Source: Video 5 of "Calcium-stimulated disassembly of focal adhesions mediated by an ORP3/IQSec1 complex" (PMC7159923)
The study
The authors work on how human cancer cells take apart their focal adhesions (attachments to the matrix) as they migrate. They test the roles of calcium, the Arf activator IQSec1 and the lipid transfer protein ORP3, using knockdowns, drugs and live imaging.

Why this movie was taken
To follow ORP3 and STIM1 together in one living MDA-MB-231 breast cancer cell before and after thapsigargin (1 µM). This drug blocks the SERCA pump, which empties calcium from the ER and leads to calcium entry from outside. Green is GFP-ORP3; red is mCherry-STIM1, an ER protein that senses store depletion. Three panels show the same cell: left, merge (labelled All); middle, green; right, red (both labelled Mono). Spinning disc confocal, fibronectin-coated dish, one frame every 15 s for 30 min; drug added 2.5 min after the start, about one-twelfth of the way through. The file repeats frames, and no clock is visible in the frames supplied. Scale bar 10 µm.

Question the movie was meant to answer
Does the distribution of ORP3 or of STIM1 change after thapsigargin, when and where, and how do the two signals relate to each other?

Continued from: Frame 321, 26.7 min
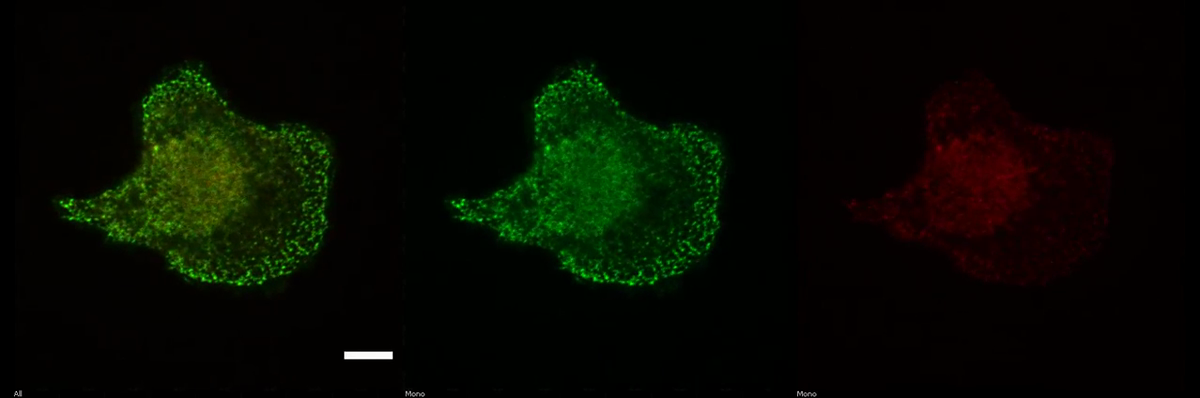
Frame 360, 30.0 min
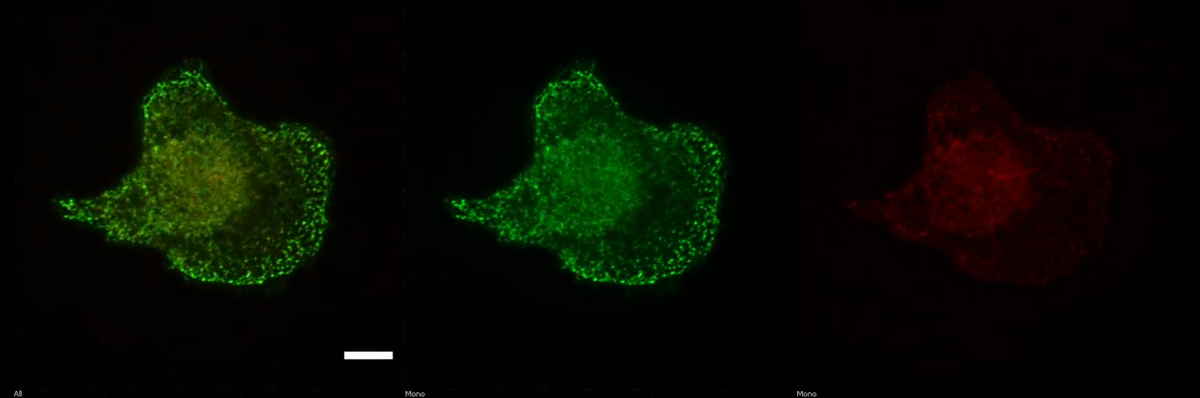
ORP3 still occupies its edge contacts when the movie ends, about 27 minutes after thapsigargin, and the system changes only slightly. At the edge of the lobe between the process and the broad lamella, ORP3 puncta line up into a nearly continuous rim by 28.4 min, while the lobe's interior becomes sparser. Contacts may be shifting toward the edge there, or the membrane may be folding up slightly. Beneath the cell body ORP3 stays a fine haze, and STIM1 remains central and smooth with faint strands.

Overall, ORP3 begins to gather first, STIM1 then clusters faster, and the bulk of ORP3 recruitment follows onto contacts that mostly carry both proteins. The STIM1 clusters then disperse within about ten to fifteen minutes, while ORP3 stays in the lamellae and process, increasingly near the edge. Because lamellar ORP3 stays sharp as STIM1 fades, this separation is probably real. Sustained calcium signalling or stable lipid and VAP binding may hold ORP3, but this movie cannot separate entry from the initial release. Protrusion stopped and thin edges withdrew as the clusters formed; no large retraction follows, and adhesion disassembly is not tested here.

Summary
ORP3, a lipid transfer protein, can bridge ER and plasma membrane, while STIM1 senses ER calcium and, in other cells, clusters at the same junctions to open Orai channels. Before thapsigargin (0–2.5 min), ORP3 was largely diffuse, with some puncta in the process and near margins, most of them with weak STIM1; STIM1 lay mainly in the central ER. ORP3 puncta began to multiply by 3.5–3.8 min. STIM1 puncta emerged from 4.2–4.5 min and rose faster, reaching half their gain at about 5.0 min. The bulk of ORP3 followed, with half its gain at 5.2–5.3 min in the lamellae and centre, and both peaked at 6.0–6.5 min at largely shared sites. STIM1 clusters then dispersed, beginning by about 7–9 min and nearly complete by 19 min, while ORP3 persisted at margins and in the process to 30 min. ORP3 beneath the cell body and in the inner lamella faded slowly. Lamellar ORP3 stayed sharp and STIM1 did not fall below its pre-drug brightness, so neither focus nor bleaching readily explains the STIM1 loss, although stores should have stayed empty. Focus may add to the central softening.

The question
Yes: both proteins redistribute after thapsigargin. ORP3 starts to move from a largely diffuse pool into puncta a little over a minute after the drug (3.5–3.8 min), beneath the cell body and at the periphery. STIM1 starts 35–45 s later but overtakes it by about 5 min, and most ORP3 arrives afterwards. They overlap most at about 6–7 min, when about nine in ten STIM1 puncta carry ORP3. They then separate: STIM1 contrast at lamellar ORP3 puncta returns to near its pre-drug level while ORP3 keeps most of its own. The movie answers timing and location clearly for this one cell. It answers their relationship only partly: overlap does not show binding, ORP3's early lead may reflect detection sensitivity, and calcium release cannot be separated from entry. Why STIM1 disperses is unknown; inactivation by sustained calcium, or loss of the lipids that anchor it, are guesses.

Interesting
1. STIM1 declusters although SERCA is blocked. In another thapsigargin-treated cell of this study that expresses ORP3, the plasma membrane PI4P probe falls steeply at about 8–13 min as ORP3 clusters, while without expressed ORP3 the probe does not fall overall. ORP3 might therefore remove lipid that supports STIM1 anchoring. Confidence in the declustering is fairly high, in the cause low. PI4P and PI(4,5)P2 probes with STIM1, with and without ORP3, plus an ER calcium sensor, would test it.

2. Protrusion stops and reverses as the clusters form. The base of the process widens from about 10 µm at 0.0 min to 15 µm at 5.2 min, already growing before the drug, then narrows to about 13.5 µm; thin lamellar rims also draw back, and ORP3 puncta come to lie within about 2 µm of the edge. Lamellipodia also collapse at about 5–9 min in other thapsigargin-treated cells of the study, but an untreated cell shows edges coming and going too. Confidence in the reversal is fairly high, in a calcium cause low to moderate. Vehicle controls with paxillin and actin markers would test it.

3. ORP3 puncta exist before the drug, and about two thirds of lamellar ones coincide with weak STIM1 spots, against about one in eight by chance. They may be resting contacts that seed recruitment. Confidence in the overlap is moderate, in seeding low. TIRF with ER and membrane markers, and VAP-binding mutants, would test this.

